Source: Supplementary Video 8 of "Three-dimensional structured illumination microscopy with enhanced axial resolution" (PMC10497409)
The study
The authors develop optical and deep learning methods intended to improve axial resolution in 3D SIM, and test them on fixed and live bacteria and mammalian cells. The computational route denoises low-light data with neural networks in two steps, then applies a third network meant to make resolution equal in all directions ("isotropization").

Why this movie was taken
To try the pipeline on live, dimly lit cells (about 0.5 W/cm²). A live U2OS cell expresses fluorescent Tomm20 (GFP-type tag, greyscale), marking the outer mitochondrial membrane. Fifty volumes were recorded; the printed clock runs from 0 to 1097.6 s, which implies about 22.4 s per volume. Three segments: (1) 3D projections of the fully processed data, scale bar 5 µm; (2) a magnified lateral view of a yellow-boxed region in four panels: raw reconstruction (top left), first denoising (top right), second denoising (bottom left), isotropization (bottom right); (3) the same four panels in axial (YZ) view, along yellow lines from segment 2, scale bar 2 µm. The clock probably restarts with each segment.

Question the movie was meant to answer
How do the labelled mitochondria look and behave over time, and how does their appearance compare between processing steps, in lateral and axial views?

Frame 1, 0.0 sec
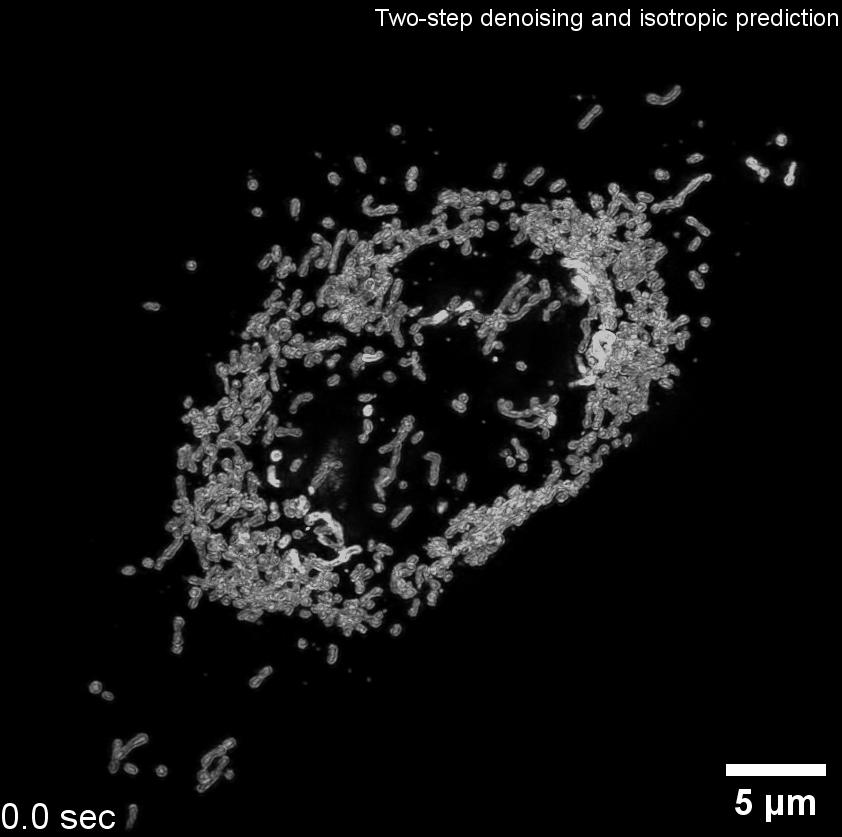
The system is the mitochondrial population of one living U2OS cell, outlined by tagged Tomm20, a receptor of the outer-membrane TOM complex that recognises proteins bound for import. The label sits on the membrane and not in the matrix, so many mitochondria appear as hollow rods or rings about half a micrometre wide. In mammalian cells, fission (DRP1) and fusion (mitofusins, OPA1) set mitochondrial length, while motors on microtubules position the organelles. The recording asks whether gentle illumination can follow them in 3D for about 18 minutes; at 22.4 s per volume, slow rearrangements should be traceable, but fast runs or the instant of a division could fall between volumes.

At the start, the population is largely fragmented: short rods and spheres dominate, with few long tubules, whereas healthy U2OS cells often hold longer networks. Stress, Tomm20 overexpression or this cell's normal state could explain that; one frame cannot decide. Mitochondria crowd around a dark central region, probably the unlabelled nucleus, and those seen across it probably lie above or below. A few sit isolated in the thin periphery. Some mitochondria are much brighter, perhaps carrying more tagged Tomm20, though overlap in projection could contribute.

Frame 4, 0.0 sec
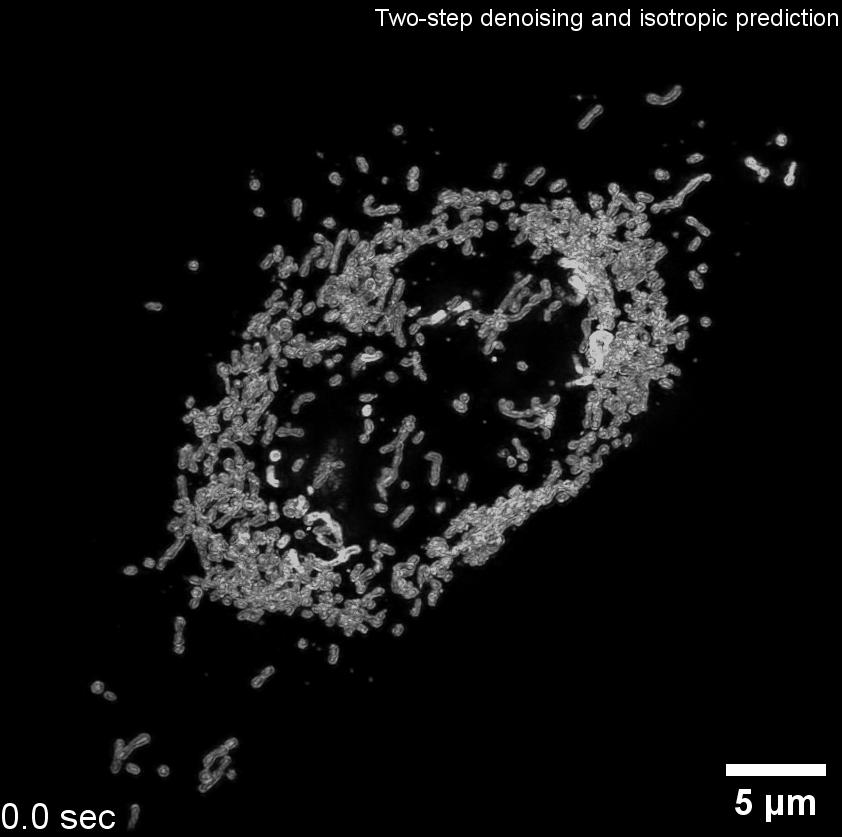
No biological time passes here: the clock stays at 0.0 s, and the same mitochondria keep their shapes while sliding past one another smoothly, as expected when a single volume is turned. The closing of the bright ring beside the nucleus is therefore overlap, not fusion.

The turn shows how the population is layered. Most dim mitochondria across the nuclear region shift slightly in the same direction as those in the flat cell margin on one side, or hardly at all, so they probably lie near the base of the cell, under the nucleus. Most of the bright rods and spheres in and beside that region shift the opposite way, placing them at another depth, probably over the nucleus's upper surface. This supports mitochondria wrapping the nucleus above and below.

It also weakens my suggestion that brighter mitochondria carry more tagged Tomm20: much of their brightness may come from depth-dependent rendering or processing, although the bright group in the far periphery does not fit that pattern.

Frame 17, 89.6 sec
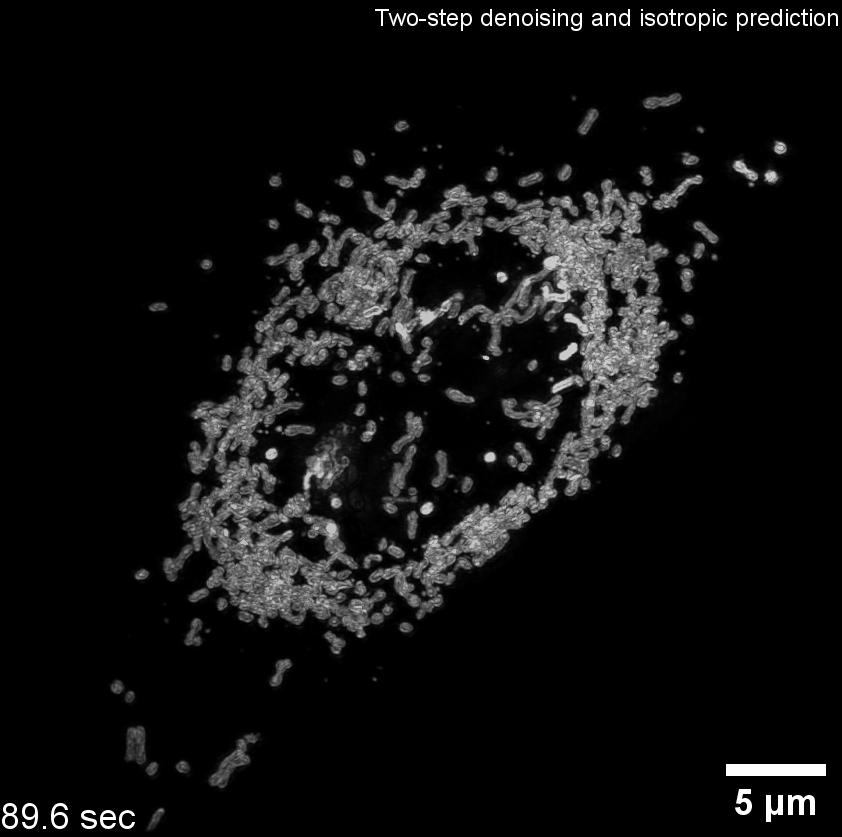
The mitochondria are rearranging locally while the population keeps its overall layout: over four volumes, the crowded collar around the nuclear region and the sparse peripheral mitochondria both persist. The view probably also changes, because mitochondria on opposite margins drift inward together, so I rely on changes in how neighbours are arranged.

Over the nucleus, a long kinked mitochondrion now appears as a short upper piece and a lower rod, distinguishable since 44.8 s. That would fit fission, although two touching mitochondria could simply have parted. Nearby, a tubule reaches further toward the bright perinuclear group by 67.2 s, possibly by motor-driven stretching, fusion or just overlap. In the thin periphery, two mitochondria that met at an angle now lie side by side, which is apposition rather than evidence of fusion.

Several spheres brighten within one or two volumes, too fast for new Tomm20 import to be a likely cause; this further favours depth or processing. The population remains largely fragmented, with no net shift toward a longer network.

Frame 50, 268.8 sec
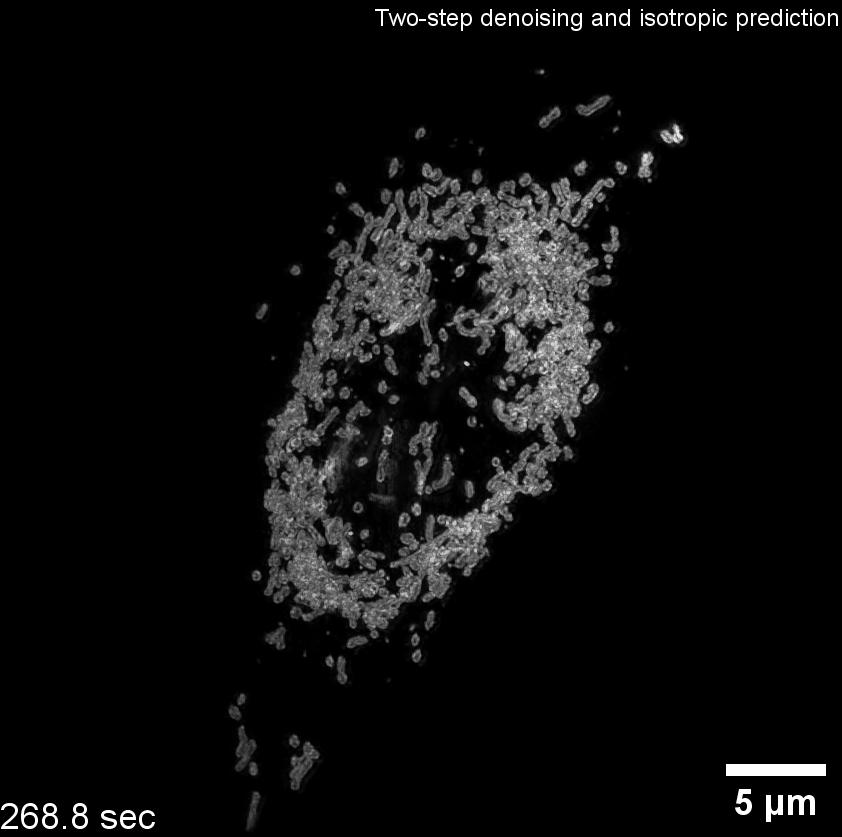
The mitochondria keep jostling locally within a stable overall arrangement. The collar narrows and both margins move inward, mostly because the projection is still turning, so this is not evidence of cell contraction.

Over the nucleus, the two pieces I read as possible fission products stay end to end and look almost continuous again near 179 s. That weakens the fission reading: they may have stayed joined, refused or simply touched. The nearby branched tubule keeps its form until about 200 s, then its free end looks curled by 268.8 s, perhaps from bending or partly from foreshortening. In the thin periphery, the paired mitochondria change angle and separation without merging, supporting apposition.

Bright mitochondria over the nucleus fade between 246.4 and 268.8 s, several within one volume. Separate organelles would hardly lose Tomm20 together, so depth-dependent rendering or processing is likelier. Short rods and spheres still dominate, with no clear further fragmentation or swelling during illumination.

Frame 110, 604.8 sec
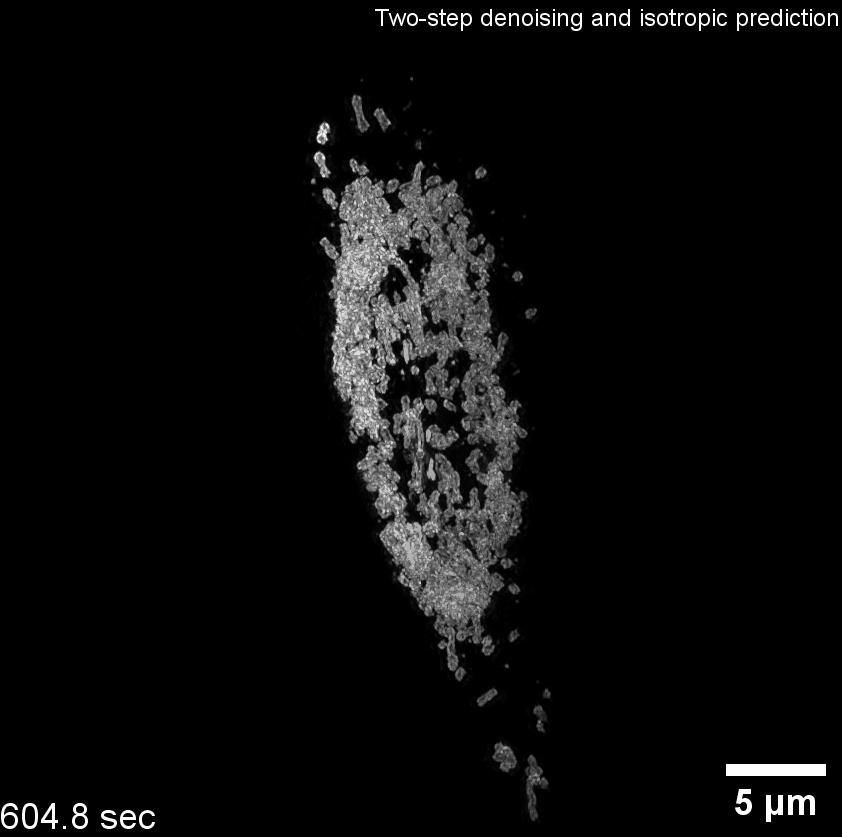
The mitochondria keep their 3D arrangement while the view turns past edge-on near 492.8 s, so the collar's narrowing and reopening is not contraction and recovery. Side-on, they fill a slab roughly 4 µm thick, flat on one face. The sparse peripheral mitochondria line up with that face, supporting a position near the base of the cell. The dense collar stays mainly in the basal part, while a thin layer lies across a dark gap on the opposite face. That fits a nucleus with few mitochondria above it, though axial shape is partly network-predicted. The outer layer looks unusually straight, perhaps because the imaged volume ends there, which could also explain the brightness changes over the nucleus.

The far-peripheral bright cluster remains bright through the turn, which favours real extra tagged Tomm20 there over depth effects. Overlap hides single fission or fusion events, but at 604.8 s the reopened view shows many short mitochondria and no obvious shift to a long network.

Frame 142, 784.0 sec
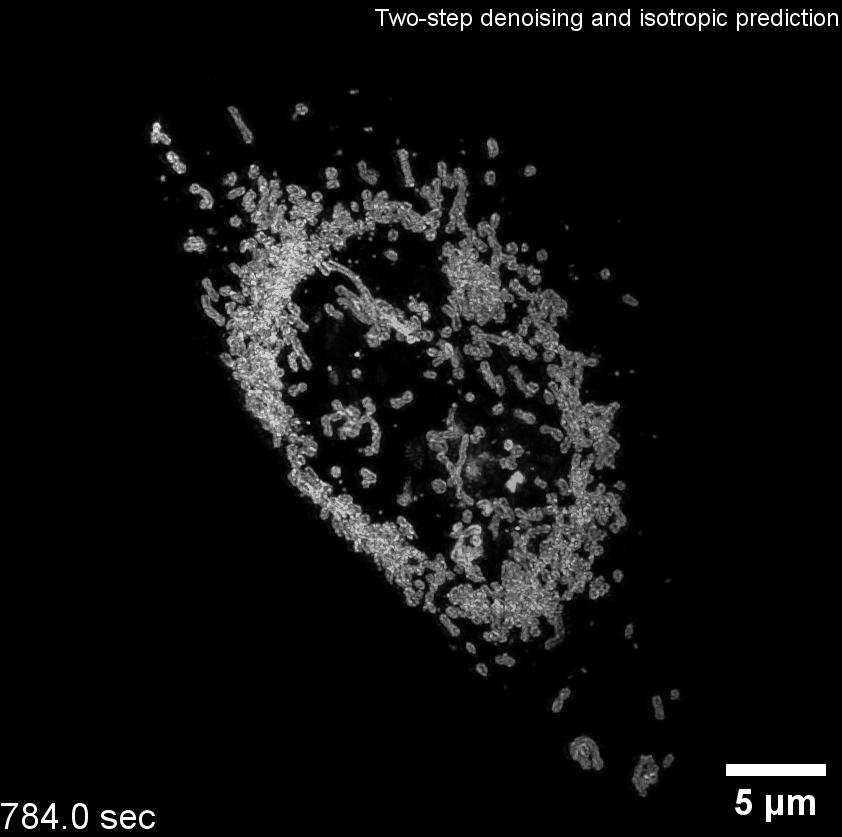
The mitochondria keep their collar-and-scatter layout while individual organelles change shape; the collar widens because the view is turning back toward face-on, not because the cell spreads. At the far tip of the cell, a rod about 2 µm long repeatedly leaves and rejoins a small cluster. It hangs below the cluster at 604.8 s, lies apart beside it at 649.6 s, overlaps it again by 672.0 s, and at 716.8 s is a free hook with a clear gap. By 761.6 s only a compact cluster is seen. The rod has probably folded onto its neighbours, through motor pull or jostling; those gaps argue against one mitochondrion curling up its own tail, and fusion is not shown. A second cluster nearby arches into a C by 694.4 s and looks tightly coiled by 784.0 s.

Over the nuclear region, a branched mitochondrion stays recognisable from 672 to 784 s while its arms bend. Arms that move together for five volumes suggest real continuity, though stable contacts could look alike. A bundle of longer tubules also persists, reaching inward from the collar, so fragmentation is incomplete.

A small group brightens sharply over the nucleus near 761.6 s amid haze, again favouring an effect of depth or processing over new Tomm20. No general swelling or further fragmentation is evident.

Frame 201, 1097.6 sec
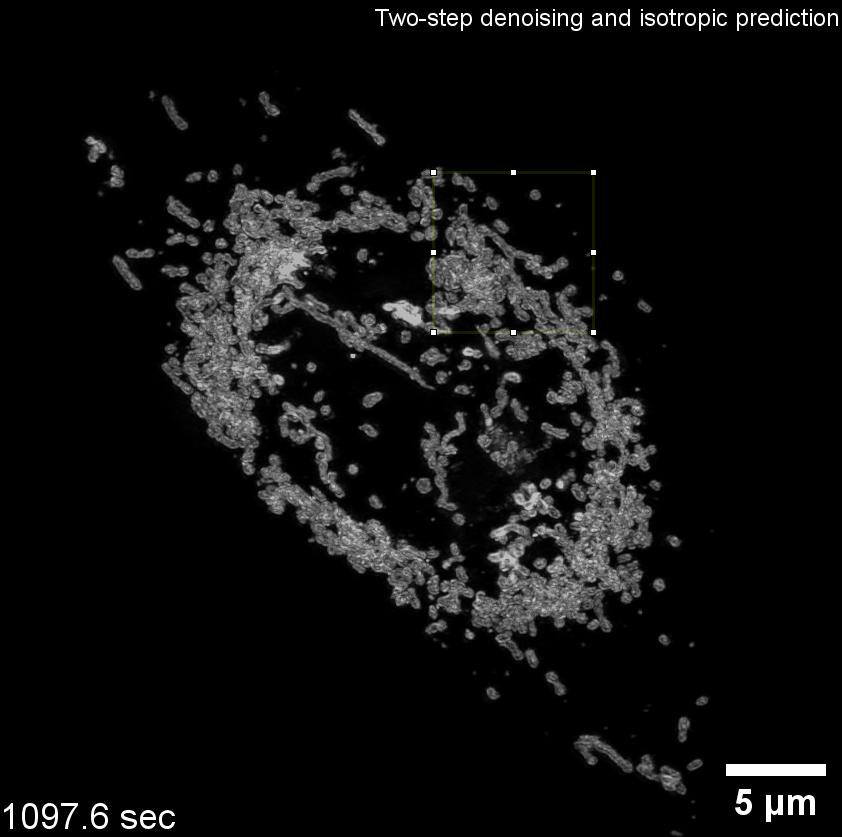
Mitochondria over the nuclear region throw out and withdraw thin tubules while the collar stays in place; the collar widens as the view returns to face-on. The tubule bundle reaching in from the collar sends a thin, straight arm back toward it by 828.8 s; the arm is about 3.5 µm long and meets the collar at 873.6 s, then is shorter and thicker by 918.4 s. From the bundle's other end a thin tip appears at 985.6 s, reaches more than 3 µm toward the cell centre by 1008 s, and lasts as part of one long strand. Nearby, a branched mitochondrion carries a tapered tip from 940.8 s, about 2 µm long at 1008 s, short at 1030.4 s and gone by 1052.8 s. Thin, straight protrusions suggest membrane pulled by motors along microtubules; in other mammalian cells KIF5B rapidly extends and retracts such tubules (PMC7478960). Overlap could still lengthen the final strand.

The other branched mitochondrion extends an arm toward the collar by 896 s and meets a body there, is clearly apart by 918.4 s, then looks continuous again by 1052.8 s, so neither fission nor fusion is established. At the far tip, a looped mitochondrion opens into a straight tail, lengthening more than rotation predicts. Short forms still dominate after 18 minutes, with no general swelling or fragmentation to indicate acute light damage.

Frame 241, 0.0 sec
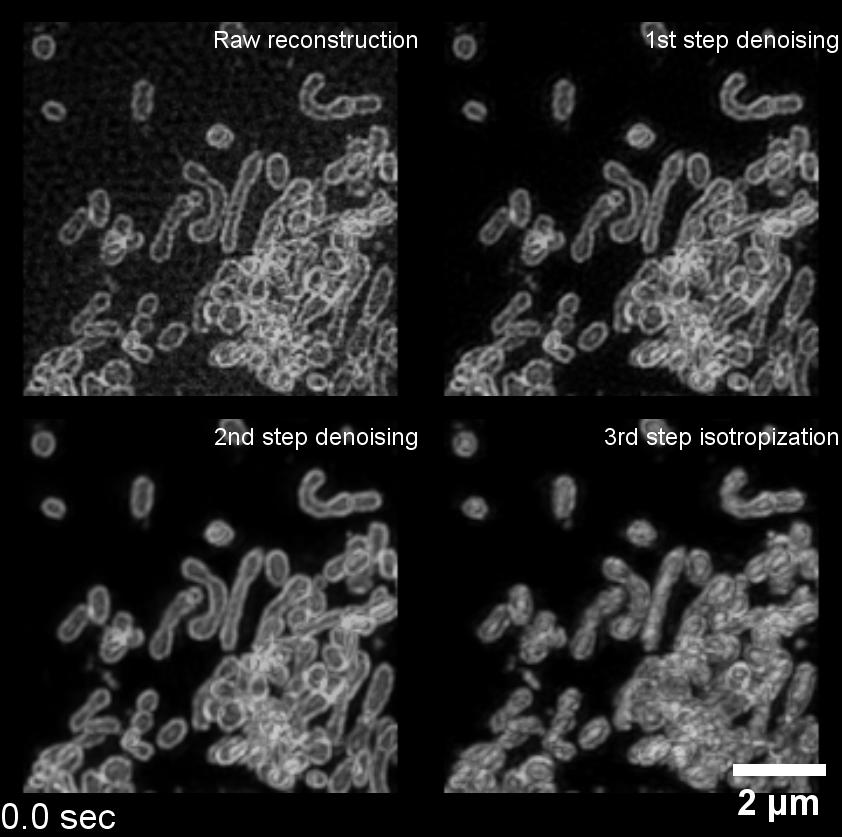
No biological time passes while the clock holds at 1097.6 s; the clock then restarts, returning us to the mitochondria at the collar's edge as they were at the beginning. The magnified field seems oriented differently from the boxed one, so I do not match individual organelles across the 18 minutes.

Tomm20 traces each mitochondrion as a closed outline around a dark interior, as expected for an outer-membrane protein excluded from the matrix. Separate spheres, ovals and rods up to about 2 µm long already appear in the raw reconstruction, so denoising did not create the fragmented population. Crossing outlines in the crowd probably mark mitochondria at different depths rather than a fused network. A hooked mitochondrion narrows where it meets a short rod: a constriction or end-to-end contact, which later volumes may separate.

After isotropization the interiors look filled, probably because membrane above and below now contributes, not because Tomm20 entered the matrix.

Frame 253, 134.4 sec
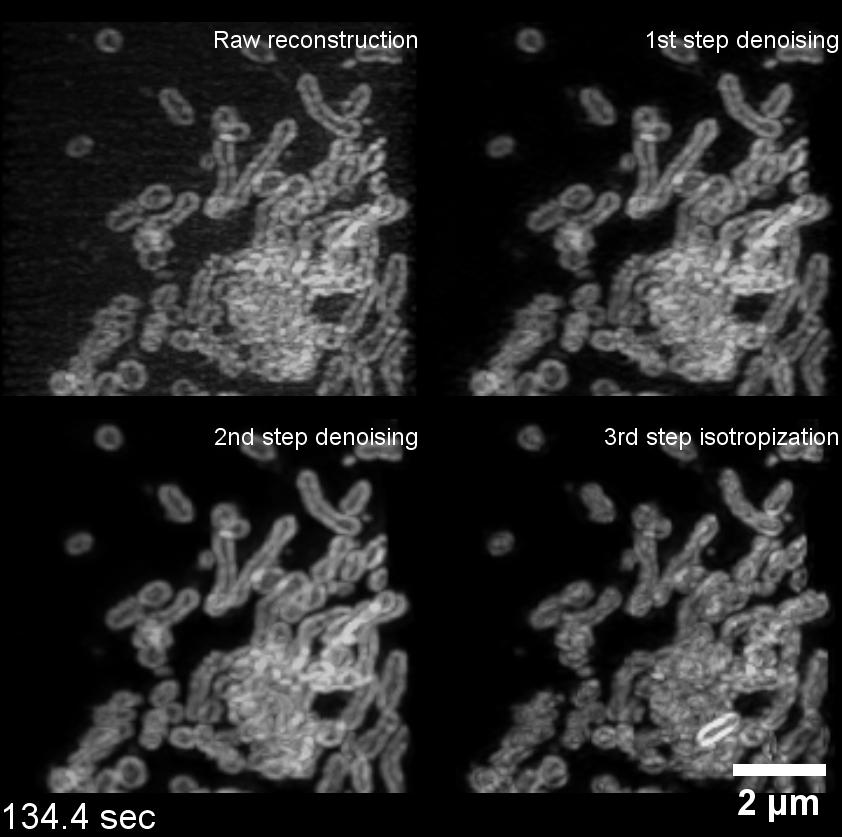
Individual mitochondria bend, swing and touch within minutes, while the crowded group stays put. Its outlines pile up and a gap opens beside it, but the view seems to be turning, so I do not read this as clustering. The hooked mitochondrion straightens by 22.4 s, and by 44.8 s its short partner has swung round to make a V with it. They remain together at 134.4 s, favouring a flexible join or tether over chance crossing.

A straight rod appears to arch into the crowded group between about 22 and 90 s, then shows a free, closed end again. That resembles the "kiss-and-run" contacts known from other cells, but overlap could look the same. A small sphere turns two-lobed, then reaches a neighbouring tubule's tip; fusion is not shown.

The sharply bright outline appears only after isotropization and comes and goes between volumes, so it is probably a processing effect rather than Tomm20 accumulation, strengthening that explanation for the earlier brightenings.

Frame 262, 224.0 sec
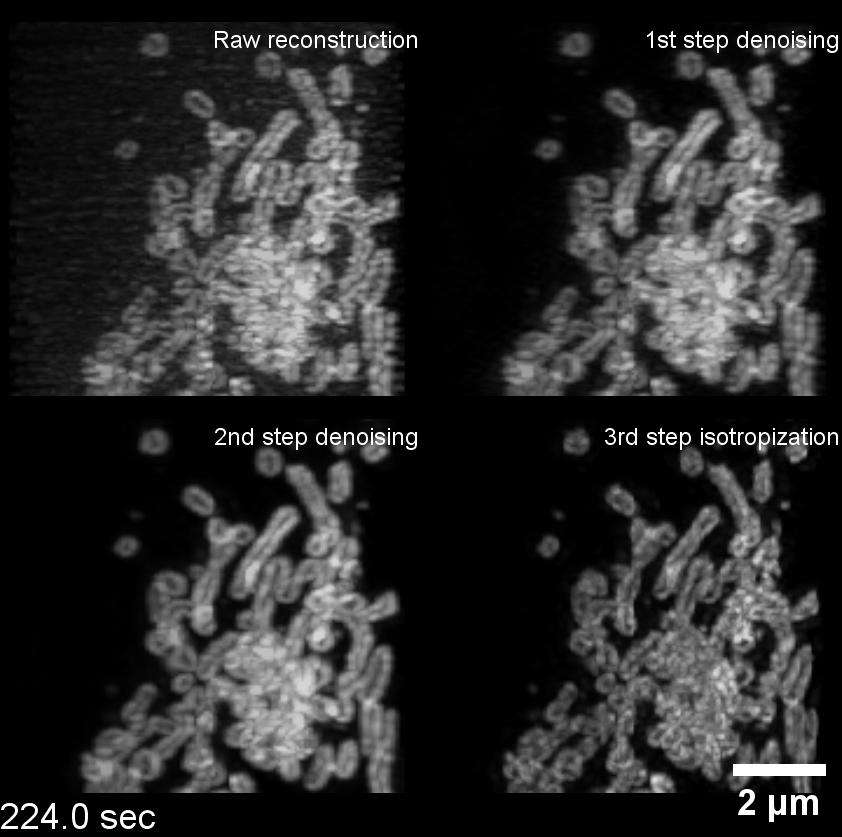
Neighbouring mitochondria separate and re-pair within single volumes, so many contacts here look brief or were only overlaps. The long rod and its short partner, together at 134.4 s, show a gap by 156.8 s and stay apart, which weakens my flexible-join reading: a true join would not open just because the view turns. Fission, release of a contact or loss of overlap could each explain it. Two longer rods meeting at their bases also come apart by 201.6 s, whereas the small body at the head of one stays attached throughout, better supporting a real branch or lasting tether.

At the sparse edge, an oval and its neighbours become an arch, then a tight curl, without showing shared membrane. The crowded group looks denser as the view foreshortens, so I do not infer clustering. The isolated spheres and rods keep clear outlines, with no swelling.

The bright outline seen only after isotropization is gone by 179.2 s, again suggesting processing.

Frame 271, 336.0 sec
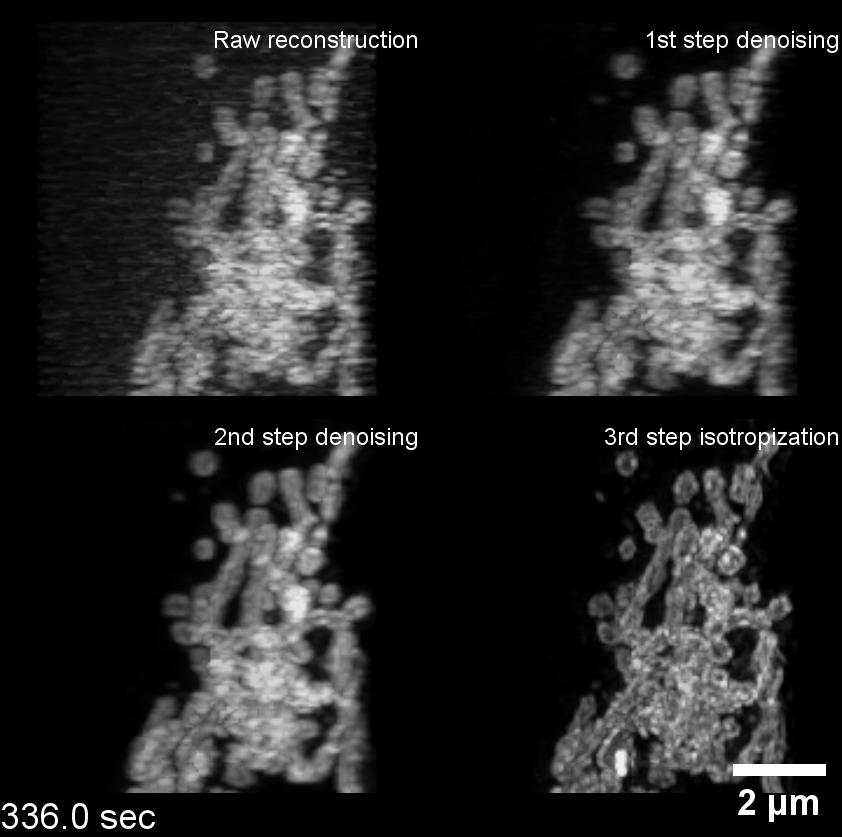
The mitochondria keep changing partners while a few longer tubules hold their form; the tightening of the whole group comes from the view turning toward edge-on. At the sparse edge, the curl noted earlier breaks up into separate ovals and spheres, supporting neighbours in contact over one curled mitochondrion. Two rods at the far end run side by side, appear to cross by 291.2 s, then make a V and part, which fits passing or overlap better than fusion.

An arched tubule beside the crowd keeps its bend and a small side body through 336.0 s, a stronger candidate for a real branch. The other branch candidate is now less certain: its head stays forked until 291.2 s, then cannot be resolved.

A patch beside the crowd brightens from 313.6 s even in the raw reconstruction, probably because membranes line up along the view; a second bright body appears only after isotropization, probably from processing. Hollow outlines blur before that step through weaker axial resolution, not Tomm20 relocation.

